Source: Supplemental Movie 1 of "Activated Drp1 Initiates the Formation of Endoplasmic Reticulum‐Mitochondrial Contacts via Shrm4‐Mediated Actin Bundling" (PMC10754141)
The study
The authors use confocal imaging of cultured vascular smooth muscle cells (VSMCs), and rat and mouse models of ischemia, to study how lack of oxygen affects mitochondrial shape and function, contacts between mitochondria and the endoplasmic reticulum, and the protein Drp1.

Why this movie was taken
It is listed as the normal-condition (no hypoxia) recording, the control for a companion movie of cells after 1 h of hypoxia. The file is labelled Movie 1, but nothing printed in the frames confirms the condition, so a mix-up with the companion cannot be excluded. One panel, red on black. Red is taken to be mitochondria: the methods describe MitoTracker Deep Red, but the movie's caption does not name the dye. Methods give single-plane 2D time-lapse at 15 s per frame, optical slice about 2 µm, 37 °C. The file has 242 frames, about 63 distinct, so many are repeats. No clock or scale bar is visible; total duration is not stated.

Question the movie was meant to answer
How do the shape, length and connections of mitochondria change over time in these cells, and do individual mitochondria divide or join?

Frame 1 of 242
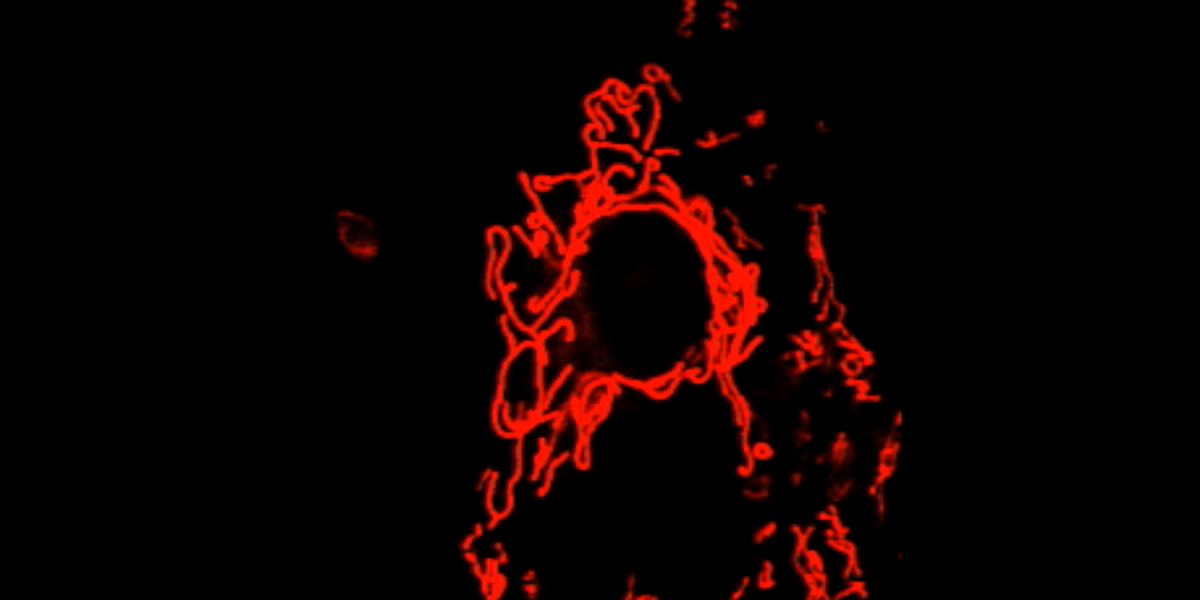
A vascular smooth muscle cell is maintaining its mitochondria as a largely tubular network: long, smooth threads hug an unlabelled oval that is almost certainly the nucleus, then run outward on either side, with loops, hooked ends and apparent branch points. In other cells, such a network reflects a balance. Mitofusins and OPA1 join outer and inner membranes, while Drp1, recruited to sites where the endoplasmic reticulum wraps the tubule, constricts and cuts it; motors on microtubules pull the threads along. Fusion lets mitochondria share contents, and fission helps distribute them and isolate damaged parts. The study asks how oxygen lack shifts this balance, and this recording is listed as the oxygenated control, though the frame cannot confirm that.

The length of the tubules suggests that fission is not dominating in the central cell. A few small rings and compact spots sit among them; rings may be curled tubules or true doughnuts, which elsewhere can accompany stress. Shorter pieces to the side, probably in neighbouring cells, may be fragments or tubules leaving the roughly 2 µm slice. Likewise, crossings beside the nucleus need not be fused junctions. One frame shows structure, not rates, so division and joining must be judged from what follows.

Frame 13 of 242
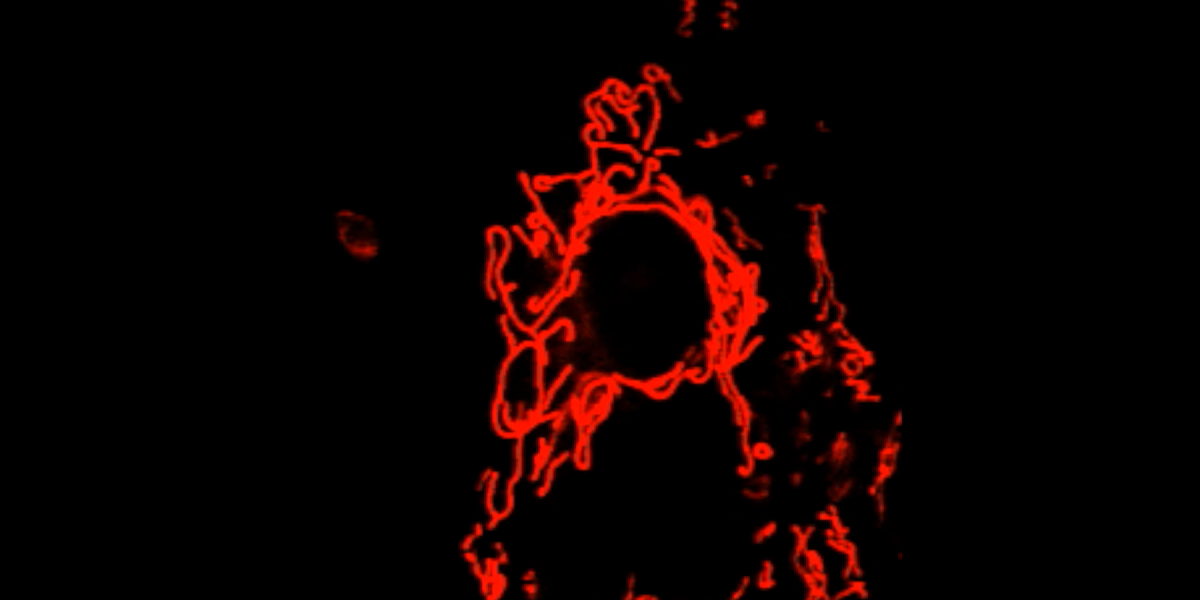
The mitochondria show no change here: every tubule, loop, ring and apparent junction around the nucleus keeps its shape and place, and none divides, joins or slides. Living mitochondria at 37 °C normally wobble at least slightly within 15 s, and even the faint out-of-focus haze beside the nucleus is the same, so these frames are most likely repeats of one exposure, with little or no real time passing for the cell. The stillness therefore says nothing about whether fission and fusion are balanced, slow or stopped in this cell, and it cannot yet separate fused branch points from tubules that merely cross. The first informative comparison will be the next distinct exposure, where tubules that move independently at a crossing would argue against a junction there.

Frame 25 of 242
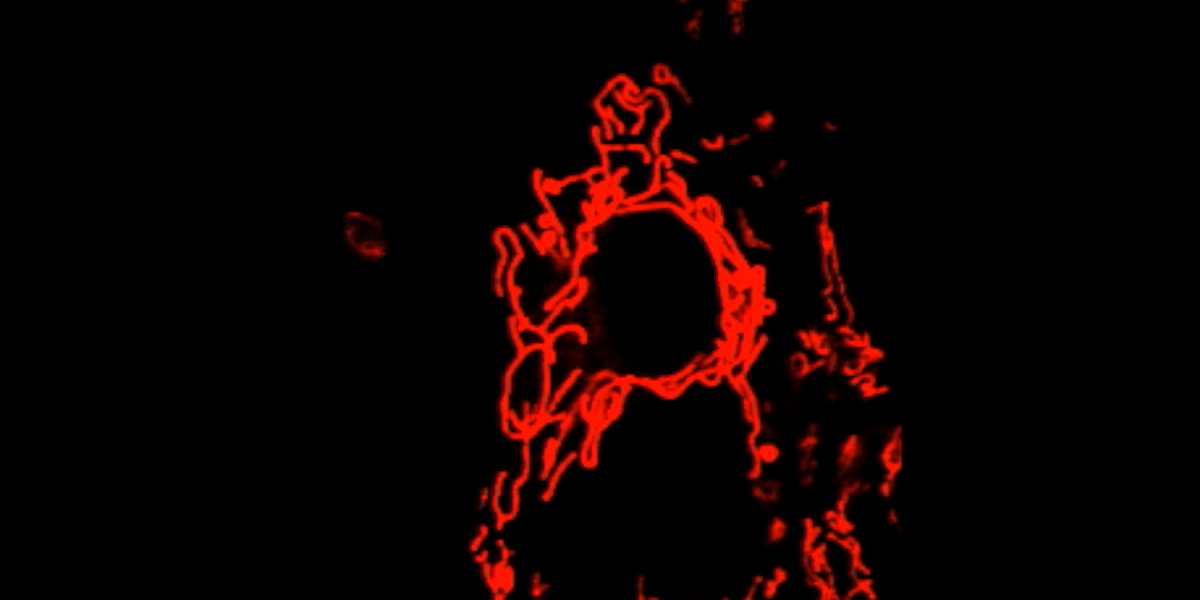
The mitochondria are now moving and bending while the network keeps its overall plan. Nucleus, tubules and even the isolated object far to one side shift together, so that common displacement is drift of the field, not cell migration. Beyond it, individual tubules flex: the knobbed thread beside the nucleus straightens against its neighbour into a hairpin, and a hooked end below the nucleus uncurls. Motors on microtubules, and tethers to the endoplasmic reticulum, probably drive and limit this.

The Y-shaped branch above the large side loop moves as a unit, favouring a real junction. In contrast, tubules that converged above the nucleus now separate, one ending in a free downward hook. That could be fission, but contact without fusion, or an end leaving the slice, fits equally well. Several small rings now look filled, probably by tilting or curling tighter. No clear division or joining is established, and long tubules still dominate.

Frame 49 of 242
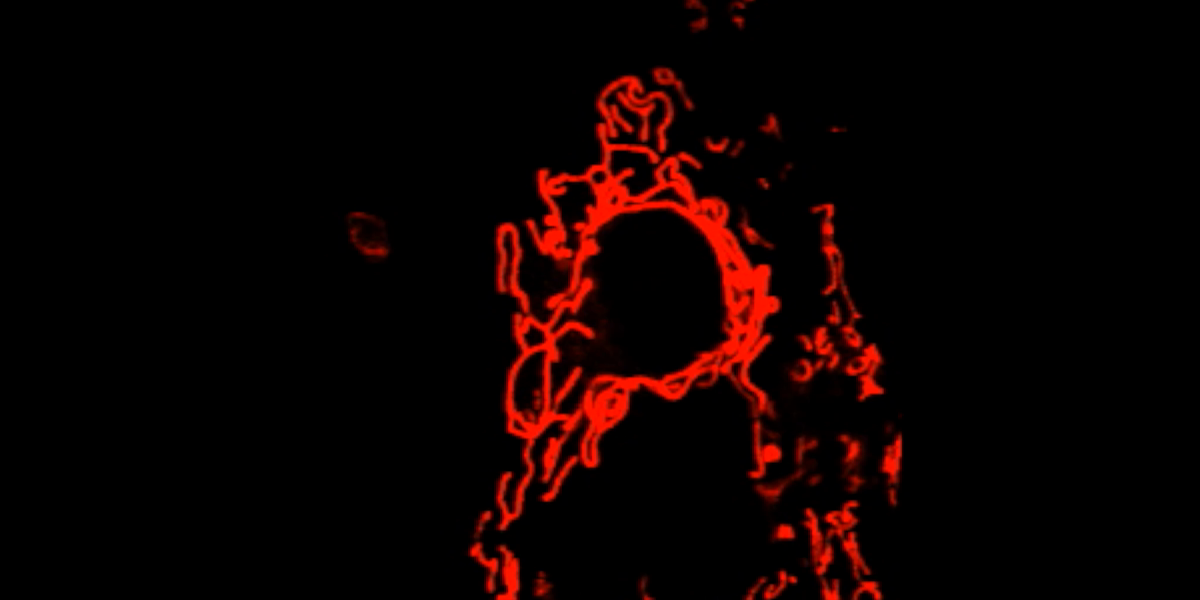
The cell keeps its tubular network while individual mitochondria pull, bend and curl within it, and two possible divisions appear. The thread that runs away from the nucleus toward the neighbouring cells was continuous; now only faint signal links its thickened, forked upper end to the stretch passing the small ring. Beside the nucleus, the long side thread bends into a tight hairpin and thins to faint signal just short of the branch above the large loop. Drp1 acting at endoplasmic reticulum contacts could do either, yet neither protein nor reticulum is labelled, and a stretch tilting out of the slice would leave the same gap.

The neighbouring hairpin has opened into separate strands, so its bend may have been contact between tubules. Above the nucleus, a filled spot resolves into a curled end and a small ring reopens, supporting reversible curling over lasting swelling. In the neighbouring cell, clumped mitochondria separate into more distinct short pieces. No joining is established, and long tubules still predominate in the central cell.

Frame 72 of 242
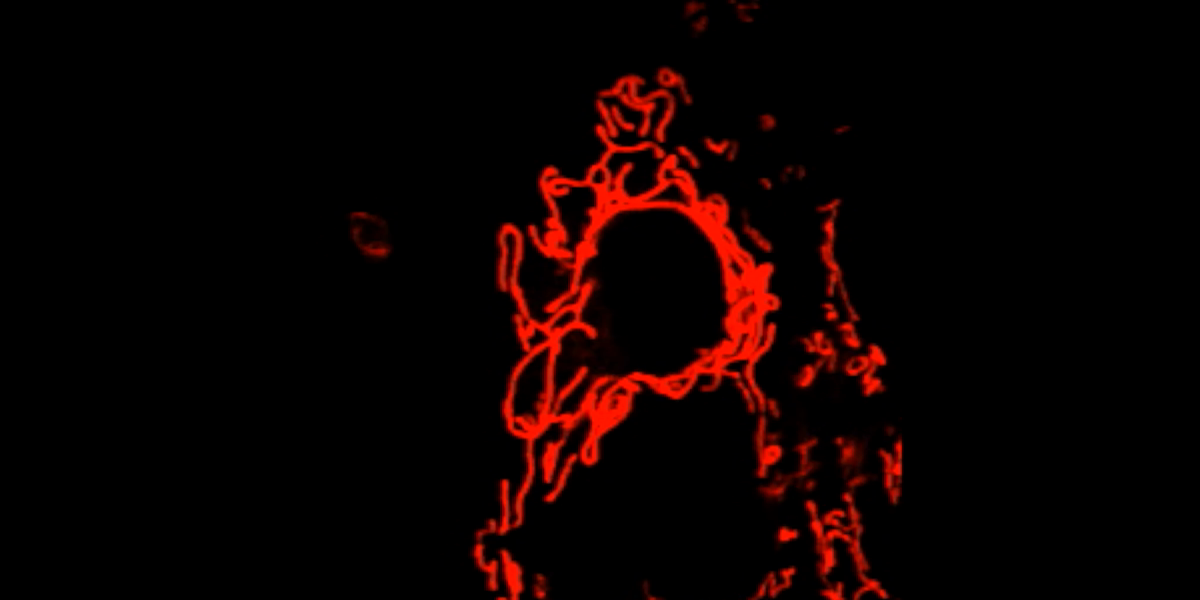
The long side thread beside the nucleus runs clearly into the branch above the large loop again, so the division suggested there now looks unlikely: the gap was probably a stretch tilting out of the slice. A cut followed by rapid refusion would look the same, but needs two events where simple movement explains both views. In contrast, the thread facing the neighbouring cells has not recovered: its link stays faint while its upper end splits into parallel strands, so that fission candidate survives.

The network is otherwise rearranging by bending. Above the nucleus, the tangled strands open into a smooth free hook. Farther out, the arch at the network's tip now shows a break in its side arm, a second fission candidate that needs to persist, with its ends moving apart, before it counts.

A solid-looking spot near the lower tubule shows a hollow centre, so at least some compact bodies are rings or curled tubules seen at different angles. The cell still keeps mostly long tubules, with no convincing shift toward fragmentation.

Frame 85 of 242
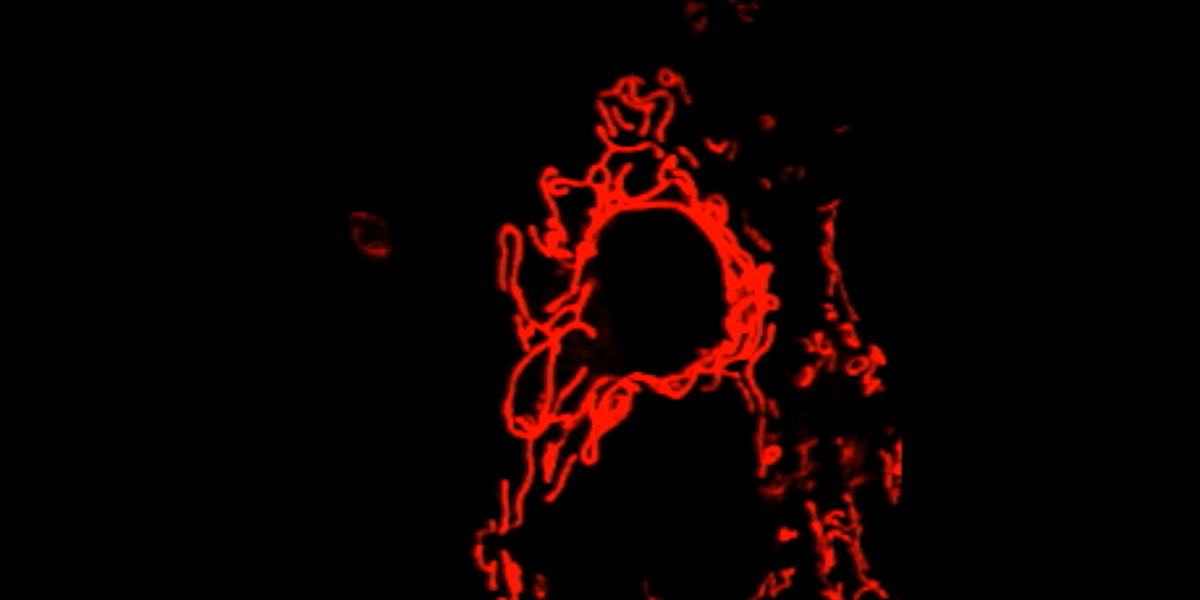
The mitochondria show no change over this interval: the hook above the nucleus, the hairpin beside it, the rings and even the faint out-of-focus haze all keep their shape and place. As in the earlier still stretch, this is most likely one exposure repeated, so probably little or no time has passed for the cell, and the stillness says nothing about how fast its mitochondria move, divide or join.

The break in the side arm of the arch at the network's tip is still there, but the same exposure shown again does not count as persistence, so fission there remains untested. Likewise, the restored contact between the long side thread and the branch above the large loop gains no support as a lasting connection. The next distinct exposure can test both: a real cut should leave two ends that move independently, while a tubule that had only tilted out of the slice could reappear whole.

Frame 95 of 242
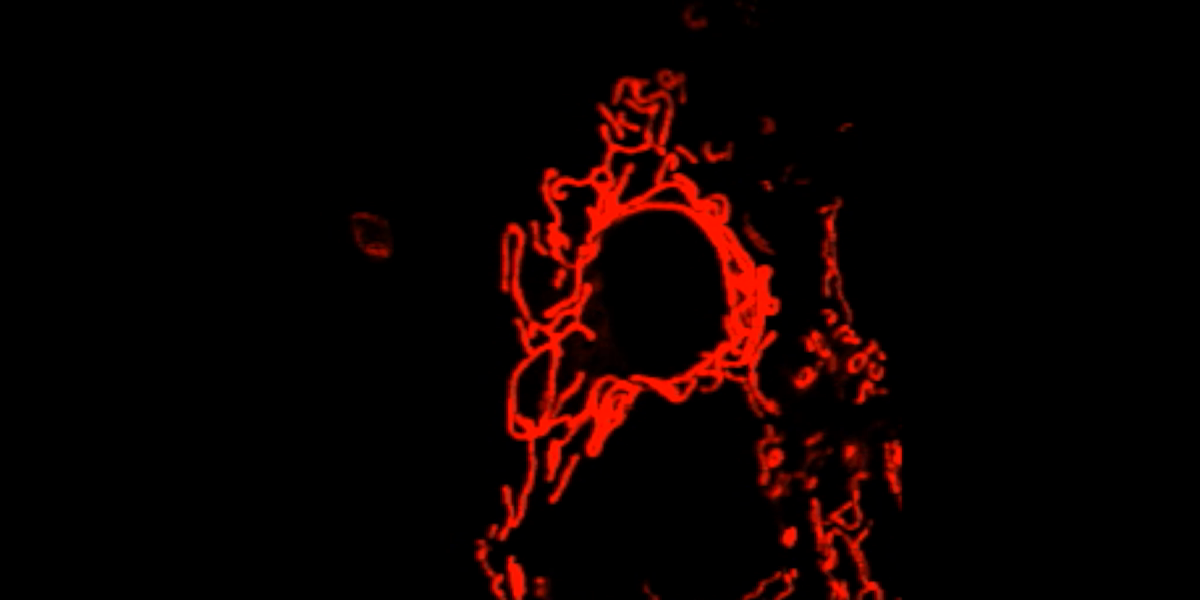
The cell keeps its tubular network while bending it, and the thread that runs from the nucleus toward the neighbouring cells now parts clearly. The faint link seen in the last two distinct exposures has gone, the thickened upper end has swung aside, and a dark gap separates it from the pieces around the small ring. Because the gap persists and widens while its ends move independently, this is the best fission candidate so far. Drp1 constriction could cut it this way, but a middle stretch leaving the slice remains possible.

The arch at the network's tip stays broken in this distinct exposure, and its upper end curls away from the side strand, which strengthens the fission reading there too. The long side thread still meets the branch above the large loop, further weakening the earlier cut there.

The free hook above the nucleus straightens. A short rod appears beside the nucleus where there was only haze, more likely rising into the slice than newly cut. Long tubules still predominate around the nucleus.

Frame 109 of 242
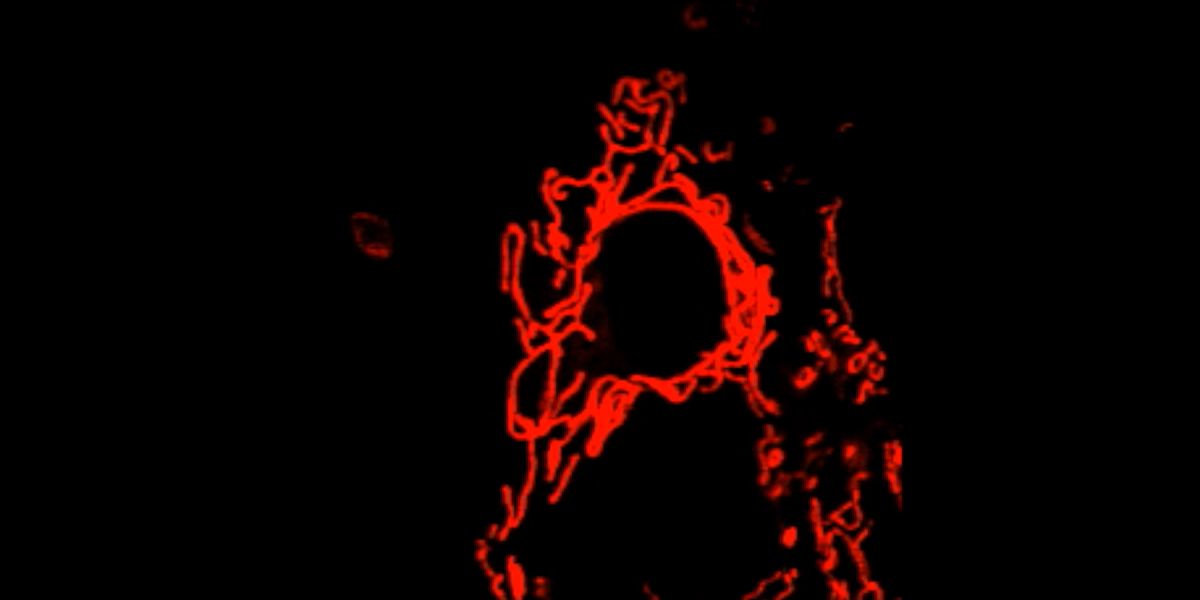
The mitochondria show no change over this interval: the short rod beside the nucleus, the branch above the large loop, the rings and the faint haze at the nuclear edge all keep their shape and place. This is most likely another repeated exposure, so probably little or no time has passed for the cell, and the stillness is not a pause in mitochondrial movement. For the same reason, the alternation of still stretches and sudden rearrangements should not be read as bursts of motor activity or of division.

Both fission candidates, the broken arch at the network's tip and the thread ending in a thickened tip on the side facing the neighbouring cells, remain open but gain no support, because the same view repeated cannot show cut ends moving apart. No joining is seen either, and the cell's tubular organisation stands as before.

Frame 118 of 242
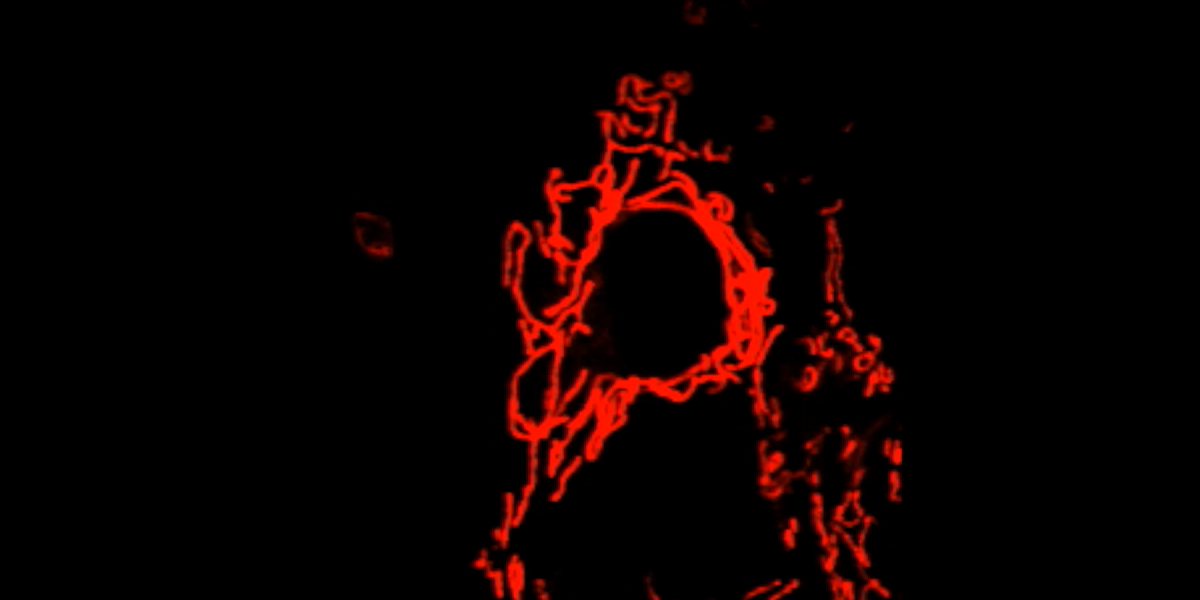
The cell's mitochondria are moving again in a distinct exposure, and the network gains a possible joining alongside a possible cut. The short rod beside the nucleus, isolated before, now meets the strand above it as a side branch. Mitofusins and OPA1 could fuse the membranes, but contact without fusion would look the same; the two would have to move together afterward.

Just below, the arm leading from the branch above the large loop toward the nucleus loses its continuity, leaving a short, bent piece with faint signal in the gap. Dipping of the middle stretch out of the slice is at least as likely as Drp1 cutting, as the earlier false break there showed.

The gap beyond the thread facing the neighbouring cells remains while that thread straightens and its tip resolves into two closely spaced ends, modestly favouring separation. At the network's tip, strands curl away from the cross-strand below, so those contacts were probably not fused junctions. Long tubules still predominate.

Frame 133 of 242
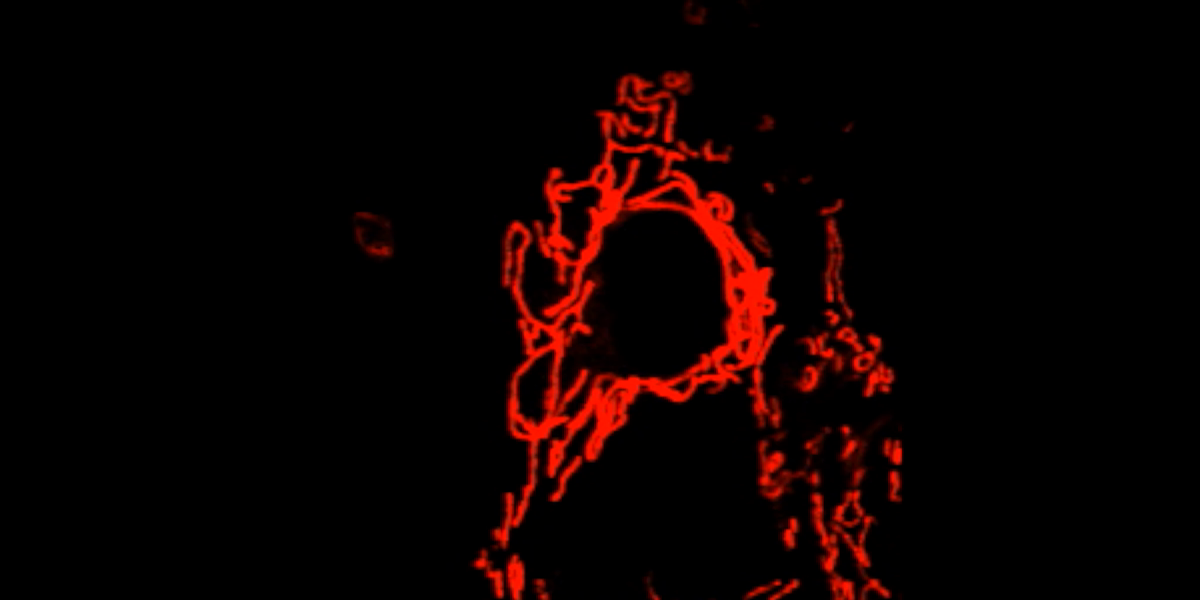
The mitochondria show no change over this interval: the short rod meeting the strand beside the nucleus, the bent piece below it, the large side loop and even the faint haze at the nuclear edge all keep their shape and place. Because living tubules would be expected to wobble at least slightly, this is most likely one exposure repeated, with little or no time passing for the cell.

The apparent joining of the rod therefore gains no support as fusion, since its contact has not yet been tested by movement. Nor does the gap in the arm leading from the branch toward the nucleus count as a lasting cut. The two older fission candidates, at the network's tip and in the thread facing the neighbouring cells, also stand where they were. The cell's mostly tubular organisation is unchanged, and the stillness says nothing about its rates of division or joining.

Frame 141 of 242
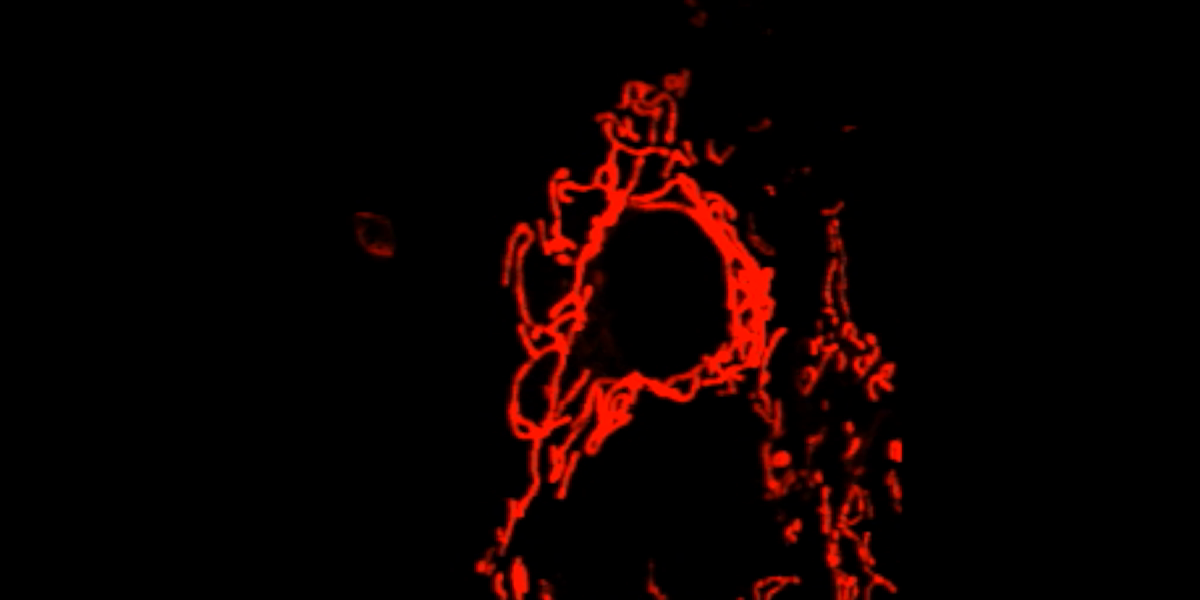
The cell keeps bending and reconnecting its tubules in a distinct exposure, and a clear joining candidate appears. Above the nucleus, the strand that had been a free hook now reaches the cross-strand and meets it end to side, where a dark gap lay before. Mitofusins and OPA1 could fuse a tip to a side this way; touching would look the same until the pair moves.

The arm from the branch above the large loop again runs toward the nucleus, so its gap was probably a stretch outside the slice. Conversely, the bridge between the side cluster and the nuclear-edge strand thins, and the short rod that hung from it is replaced by one compact piece. That rod's apparent joining therefore gains no support; retraction, tilting or Drp1 cutting would fit.

The thread descending from the large loop still meets the shorter thread beside it, which has slid outward so that they now touch near its free end. Across the nucleus, a curled ring opens into a hook. Long tubules still predominate there.

